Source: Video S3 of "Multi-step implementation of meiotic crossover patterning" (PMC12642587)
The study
The authors use single-molecule localization microscopy and real-time confocal imaging of the C. elegans germline to ask when and how sites of meiotic recombination are chosen to become crossovers.

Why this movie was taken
It is the time-lapse of living, mechanically immobilised adult worms carrying two endogenously tagged crossover factors, MSH-5::Halo (JF639 dye) and COSA-1::mNeonGreen. The round objects are meiotic nuclei in pachytene; nuclei move slowly along the germline as meiosis progresses, so one field holds successive stages. Single panel, shown on a white background in grey and magenta; which colour is which protein is not labelled in the frames (probably grey MSH-5, magenta COSA-1). Each frame is a maximum intensity projection of a spinning-disk confocal stack at 20°C. The printed clock runs from 0 to 26 min, about 1 min per frame. Scale bar 5 µm.

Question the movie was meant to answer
How do MSH-5 and COSA-1 foci behave over minutes in individual nuclei, and does this differ with position along the germline?

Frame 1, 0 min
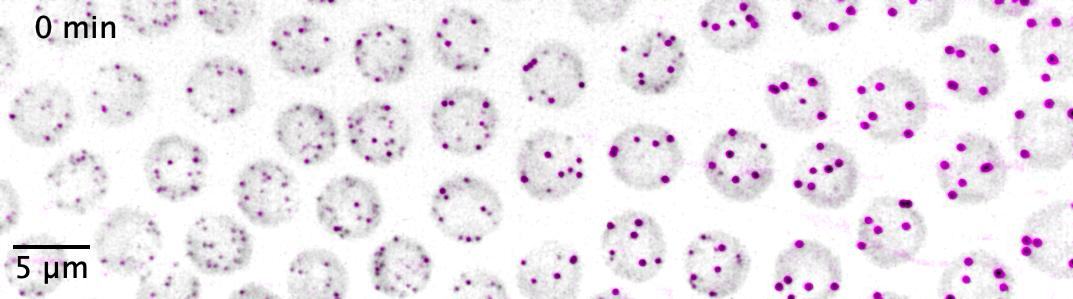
These are pachytene nuclei in a living worm's gonad, where each of six homologous chromosome pairs is held together by a synaptonemal complex. Meiotic double-strand breaks outnumber the crossovers finally made. From other work, MSH-5, with its partner MSH-4, binds and stabilises joined-DNA repair intermediates, and COSA-1, a cyclin-like protein, concentrates at sites becoming crossovers. Normally each pair keeps one such site, so late pachytene nuclei carry about six COSA-1 foci, and every pair gains the link it needs to segregate. The movie asks how this selection unfolds over minutes: whether sites flicker, grow or lose protein.

Because nuclei advance along the germline, this field already holds the sequence in space. Nuclei at one end carry many small, weak foci, mostly the signal that is probably MSH-5, with little COSA-1. Nuclei at the other end carry only a handful of large, bright foci rich in COSA-1, consistent with designated sites. Between them, single nuclei hold both kinds: in the close-up, a few strong double-labelled foci sit among fainter, COSA-1-poor ones, suggesting that selection is under way. Diffuse signal fills the nuclei, probably a pool of unbound protein. One frame cannot show whether weak foci feed strong ones or simply dissolve.

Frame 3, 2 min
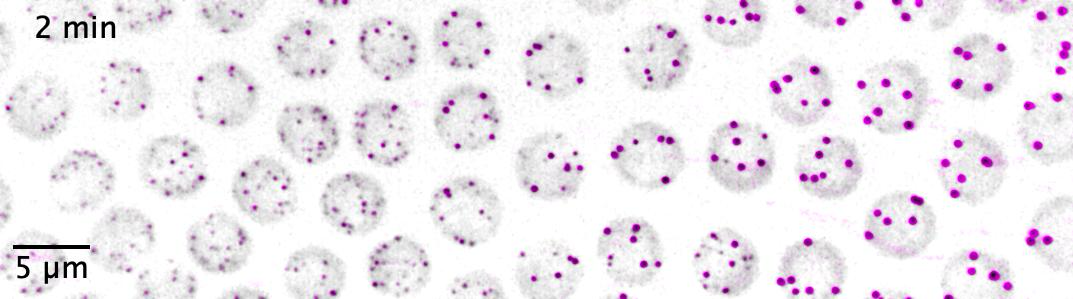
The selected sites are holding their protein while the chromosomes carrying them keep moving. In the late nucleus at the centre of the close-up, six strong foci appear as five at 1 min and as six again at 2 min. Two foci most likely overlapped in the projection, so this is not evidence that a site dissolved or fused. Its foci shift by roughly half to one micrometre per minute relative to each other, so chromosomes rearrange within the nucleus as well as any turning of the whole nucleus. In other work, dynein drives such motion through chromosome ends attached to the nuclear envelope; that is probably the source here.

In a less advanced neighbour, a weak, COSA-1-poor pair persists beside strong foci and becomes better resolved, so weaker sites can last at least two minutes. Earlier nuclei still hold many small foci, but they are too crowded and mobile to show whether individual sites are turning over. No clear gain or loss of a designated site is visible yet.

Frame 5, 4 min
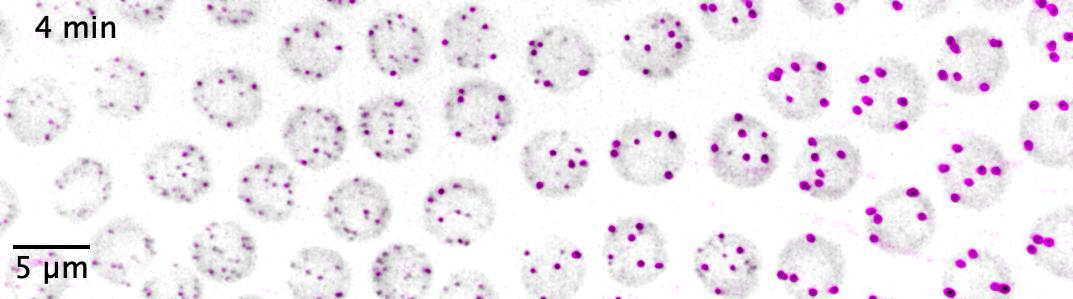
The chromosomes keep reshuffling over these two minutes while the stronger recombination sites hold their protein. In the upper right nucleus of the close-up, six strong double-labelled foci persist at 2, 3 and 4 min. A few weak, mostly MSH-5 (probable) foci also remain, though some drop below clear detection. Because they are near background and mobile, this does not show that those sites dissolved.

The nucleus below it shows how sites move together or apart. Two foci that nearly touched separate to roughly 0.8 µm, so they are two sites, perhaps on different chromosome pairs; tissue movement while the 4 min stack was recorded may have stretched that gap. Two weaker foci nearby stay about 0.6 µm apart while shifting together, as expected if they share one chromosome axis, although a projection cannot prove that. One weaker focus looks richer in COSA-1 at 4 min, but one frame is too little to call it designation.

Late nuclei keep their few bright foci, and early ones remain crowded with dim foci. Selection therefore probably takes longer than these four minutes.

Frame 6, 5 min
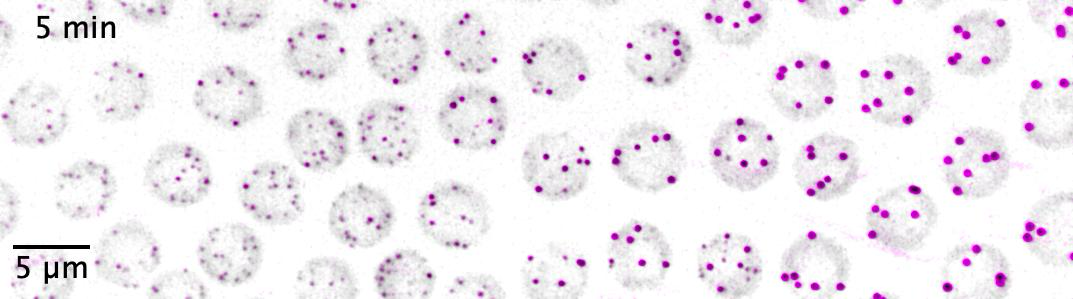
The designated sites keep their COSA-1 through this minute, even as the late-pachytene tissue shifts. In the central late nucleus of the close-up, all six strong, double-labelled foci can be followed, with no clear gain or loss. The nuclei nearest the late end travel by up to about 1.3 µm along with their foci, while mid-pachytene nuclei shift much less and partly in the opposite direction. This is probably gonad or body movement, not chromosome motion.

That movement had probably begun during the 4 min stack, where several late foci are smeared or doubled. In the central nucleus, two sites appear to close from roughly 0.9 to 0.55 µm while the other four keep nearly the same arrangement, but the same pair was only about 0.45 µm apart at 3 min. Part of this apparent approach is therefore probably the end of that distortion. In the nucleus above, another pair comes close enough to touch. Each pair still shows two spots, so they remain separate sites, probably on different chromosome pairs.

Early nuclei remain crowded with weak foci, so selection makes no visible step here.

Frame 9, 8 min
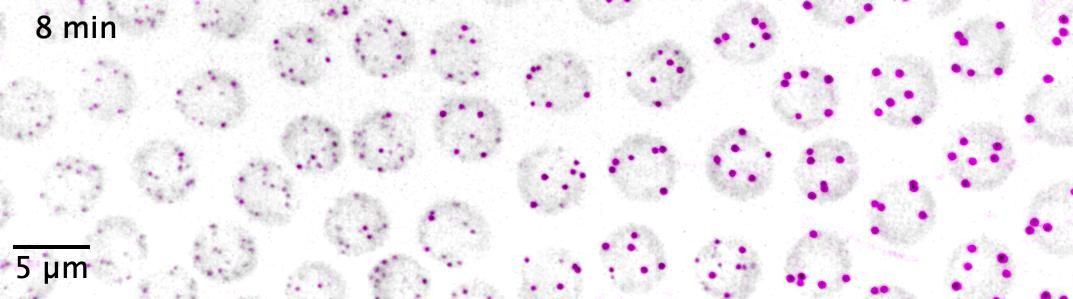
One nucleus near the end of selection now seems to be losing weak sites while its designated ones hold. In the upper nucleus of the close-up, several faint, COSA-1-poor foci along one side fade between 5 and 8 min. A seventh compact focus beside the strong ones loses about half its COSA-1 but less than a fifth of its MSH-5 (probable), so COSA-1 may leave a rejected site first. Six double-labelled foci remain, as expected if each chromosome pair keeps one. The weak sites have probably shed MSH-5 as their intermediates are repaired without crossing over, although photobleaching or motion blur could also hide foci this faint. Clearing is not general: two less advanced nuclei keep COSA-1-poor foci throughout these minutes.

In the later nucleus below and beside it, a mostly MSH-5 focus stays about 0.7 µm from a strong site through 7 min. By 8 min it is no longer separate, and the strong site has a darker edge. It may be overlapping that site or have dissolved; one frame cannot prove merging.

Elsewhere, two strong foci touch at 7 min and part at 8 min, showing that contact need not mean fusion. Early nuclei remain crowded with weak foci.

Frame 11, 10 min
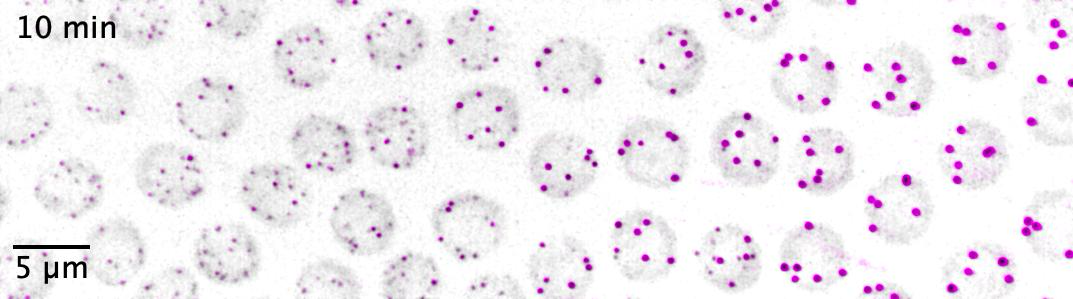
The clearest lesson here is that a weak site can persist beside a designated one without feeding it. In the right-hand nucleus of the close-up, the mostly MSH-5 (probable) focus that had vanished against a strong site at 8 min stands about 0.7 µm away at 9 min, then lies within roughly 0.4 µm at 10 min. The two sites had probably overlapped, perhaps by shifting along or around one flexible chromosome axis.

The upper nucleus keeps its six double-labelled foci. One COSA-1-poor focus fades almost to background by 10 min, while another nearby remains visible, so weak sites probably do not all clear at once, though focus and motion could hide one this faint.

A nucleus that still carries many weak foci beside late neighbours shows another step. From 8 to 10 min, COSA-1 at one of its outer sites falls by nearly half while MSH-5 there falls by about a fifth. The two proteins are at the same depth, so the changed ratio is hard to blame on focus. COSA-1 may be leaving a site that still holds MSH-5.

Late nuclei retain their designated sites; one apparent drop from six foci to five comes as two converge into an elongated spot. Early nuclei remain crowded with weak foci.

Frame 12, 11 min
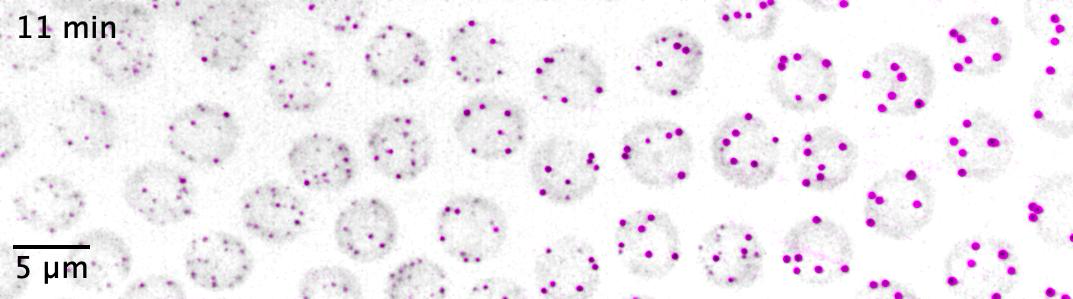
Even in earlier pachytene, many recombination sites now prove stable over this minute, which tempers my view that those nuclei are too crowded and mobile to follow. The early end of the germline lurches sideways by about 1.7 µm while late nuclei move much less, so this is probably gonad or body movement. Sites travel with their nuclei: in the left close-up nucleus, the strong focus, the weaker foci across from it and even one near background keep almost the same arrangement.

Two weak sites there stay about 0.3 µm apart without fusing, although their COSA-1 signal looks fainter; one frame cannot separate loss from a focus change. In the upper close-up nucleus, a crowded group rearranges and cannot be matched site by site.

Each of these early nuclei holds one focus brighter than the rest, perhaps an early lead in protein accumulation, but none visibly grows. In the many-foci nucleus beside late neighbours, the outer site that was losing COSA-1 now keeps only about a quarter of its 8 min COSA-1, while its MSH-5 (probable) focus is still plain. Losing COSA-1 and losing MSH-5 therefore look like separable steps. Late nuclei show no clear gain or loss of designated sites.

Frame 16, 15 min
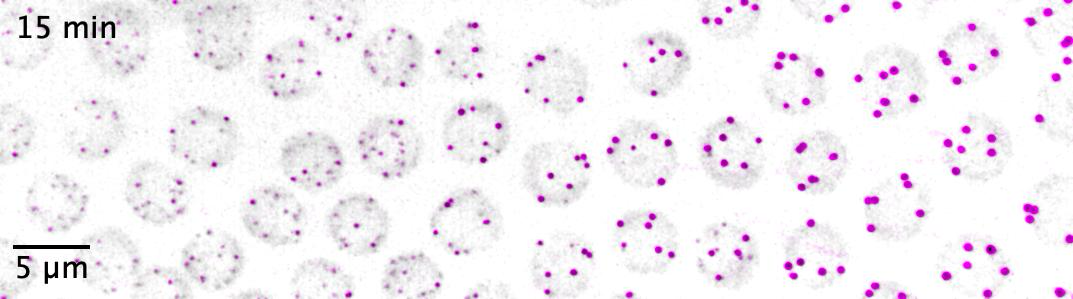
Designated sites stay separate and keep their COSA-1 here, even when chromosome motion presses them together. In the lower close-up nucleus, two strong double-labelled foci about 0.7 µm apart touch at 13 min and are distinct again at 14 min, reaching roughly 0.9 µm by 15 min, so the contact was an overlap, not fusion. All six of its foci persist, but one stays clearly smaller. It may have been designated later or lie at a different depth; it does not visibly grow in these four minutes.

The upper nucleus also keeps six double-labelled foci, one of them weak. One fainter site loses its remaining COSA-1 between 11 and 13 min while its MSH-5 (probable) hardly changes, again suggesting that COSA-1 leaves first. Two COSA-1-poor sites then sink almost into the nucleoplasmic signal by 15 min. Whether MSH-5 leaves them is unclear, because the diffuse MSH-5 signal across late nuclei falls by about a quarter in the same minutes, as bleaching would produce, and a less advanced nucleus still shows its COSA-1-poor focus.

In the right-hand nucleus, a COSA-1-poor companion repeatedly disappears against a strong site and reappears about 0.5 µm away, again arguing against merging. Across the field, the early-to-late gradient is unchanged.

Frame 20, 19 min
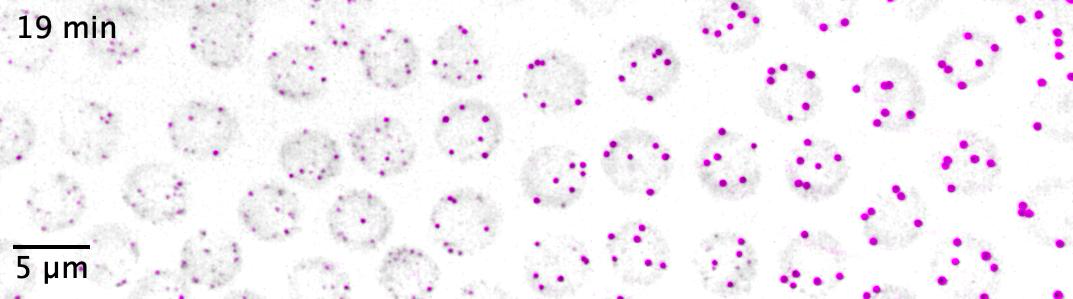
The designated sites keep their COSA-1 over these four minutes, while a weak one beside them fades from view but may not be gone. In the central close-up nucleus, six double-labelled foci persist as a COSA-1-poor companion detaches from one of them, stands about 0.6 µm away at 17 and 18 min, and is undetectable at 19 min. It had dimmed while separate, and by more than bleaching alone would explain in one minute, so absorption by its neighbour is unlikely. Still, this companion has vanished and returned before, and focus, overlap or the falling MSH-5 (probable) signal could hide it. The strong neighbour does not visibly brighten. The smallest of the six foci also stays small, so it shows no measurable catch-up. A less advanced nucleus nearby keeps its COSA-1-poor focus through 19 min, so weak sites are not all being cleared at this pace.

Chromosome motion continues. In the central nucleus two designated sites approach from roughly 1.5 to 0.8 µm between 17 and 19 min, and in the upper left nucleus two touch at 16 min and part by 17 min. In the nucleus to the right, touching sites spread until six are distinct, revealing overlap rather than new designation. Early nuclei remain crowded with weak foci.

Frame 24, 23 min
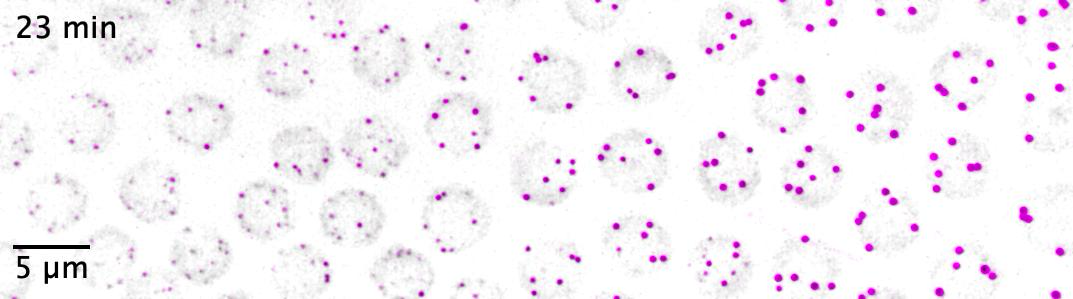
Designated crossover sites change neighbours as their chromosomes move, without merging or visibly losing COSA-1. In the left close-up nucleus, two touching double-labelled sites separate steadily from about 0.3 to 1.3 µm between 19 and 23 min. One of them then comes within roughly 0.45 µm of a third site. In the lower right nucleus, one pair opens from about 0.4 to 1.1 µm while another closes from 1.0 to 0.4 µm. All six sites can be followed in both nuclei. Since each chromosome pair normally keeps one designated site, these are probably different pairs sliding past one another, with some of the crossing due to projection.

The upper right nucleus also keeps six sites, but in nearly the same arrangement, so movement inside neighbouring nuclei is not synchronous. No weak companions are visible in these late nuclei, as expected if selection has finished, although a diffuse nucleoplasmic pool remains. Less advanced nuclei still hold COSA-1-poor foci; these have dimmed together with the nucleoplasmic MSH-5 (probable) signal, so much of the dimming is probably dye loss. Early nuclei still carry many weak foci, with no clear step toward designation.

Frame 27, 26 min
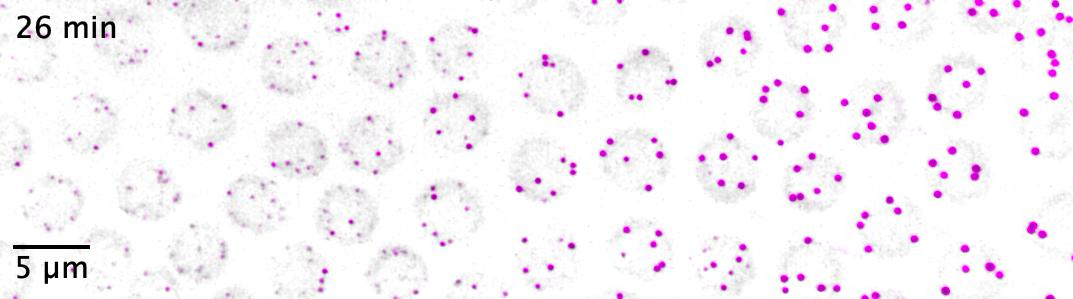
Designated crossover sites end the movie still rich in COSA-1 while their chromosomes keep shuffling. In the central late nucleus of the close-up, two of the six double-labelled foci part from about 0.4 to 0.8 µm, touch again at 25 min and separate to roughly 0.9 µm by 26 min. Neither changes obviously, so contact is reversible and probably joins sites on different chromosome pairs only in projection. In the nucleus to its right, a pair that touched for three frames opens to about 0.6 µm. MSH-5 (probable) in strong foci has fallen by roughly 25–50% since the start and nucleoplasmic MSH-5 by about 60–70%, in nuclei of every stage, so bleaching is the likely cause.

Selection is not strictly tied to position: one nucleus beside late neighbours still carries several weaker foci among its strong ones. In a less advanced nucleus, one site on the nuclear rim that held little COSA-1 at 4–12 min now carries roughly four times as much, while a site about 1.5 µm away does not change. This is the best candidate for COSA-1 accumulating at a chosen site, although faint, moving foci are hard to follow with certainty. Early nuclei remain crowded with weak sites.

The early-to-late gradient has barely moved in 26 minutes. In other work, nuclei advance about one row per hour, slowing to 0.6–0.8 in mid to late pachytene (PMC13439936), so this movie samples several stages side by side, and full progression from many sites to six probably takes hours.

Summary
In pachytene, many repair intermediates load MSH-5, but normally each of six chromosome pairs keeps one COSA-1-rich crossover site. This gonad shows that sequence in space: from 0 min, early nuclei hold many weak foci, intermediate nuclei hold strong and weak ones, and late nuclei hold about six large, COSA-1-rich foci. The gradient barely changes by 26 min. Designated sites keep their COSA-1 while chromosomes reshuffle, probably driven by dynein through the nuclear envelope. Sites touch and part repeatedly (7–8, 13–15 and 24–26 min) without fusing. Weak sites behave variably. Some lose COSA-1 within minutes while keeping MSH-5 (probable): one at 8–11 min and another by 13 min. A few fade from view, but several COSA-1-poor foci in intermediate nuclei last beyond 20 min. MSH-5 signal falls everywhere, by about 60–70% in the nucleoplasm and 25–50% in strong foci, probably through bleaching, so dimming of faint sites alone does not show that they dissolved.

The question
Partly answered. Strong, double-labelled foci in intermediate and late nuclei are stable for minutes: six persist at 2–4, 11–15 and 19–23 min, and most changes in count are explained by overlap. Weak foci in intermediate nuclei often last many minutes, with no clear growth of neighbouring strong sites; the clearest change is COSA-1 leaving before MSH-5. Early foci are more numerous and weaker; many hold position at 10–11 min, but most cannot be followed individually. Behaviour therefore differs with position, mainly in how many weak, changeable sites remain. There is no unambiguous designation event, but one weak site in an intermediate nucleus gains roughly fourfold COSA-1 between 4–12 and 20–26 min while a neighbour does not. Bleaching, depth, projection and display saturation of the brightest COSA-1 foci prevent reliable rates of loss or growth.

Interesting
First, at 0 min, before bleaching, late foci already carry more COSA-1 and no more MSH-5 (probable) than less advanced strong ones. Together with COSA-1 leaving weak sites, this suggests that COSA-1, more than MSH-5, marks a site's fate. I am fairly confident of the pattern, less of its cause; calibrated two-channel intensities with swapped tags would test it.

Second, a nucleus beside late neighbours keeps weaker foci among strong ones from 0 to 26 min. Selection may follow each nucleus's own progress, perhaps delayed by an unfinished chromosome pair. The mismatch is clear, the delay speculative; staining for synapsis and CHK-2 activity markers could test it.

Third, one intermediate nucleus keeps a cluster of foci on one side throughout, despite chromosome motion, and elsewhere weak companions stay near strong sites. Some neighbours may share a chromosome axis, with the weaker awaiting removal. The authors' companion movie with traced chromosome axes fits this: a mid-pachytene nucleus carries several COSA-1 foci on one chromosome pair, some present only in some frames. Confidence for this nucleus is low to moderate; three-dimensional tracking with a labelled axis and a single marked chromosome would test it.

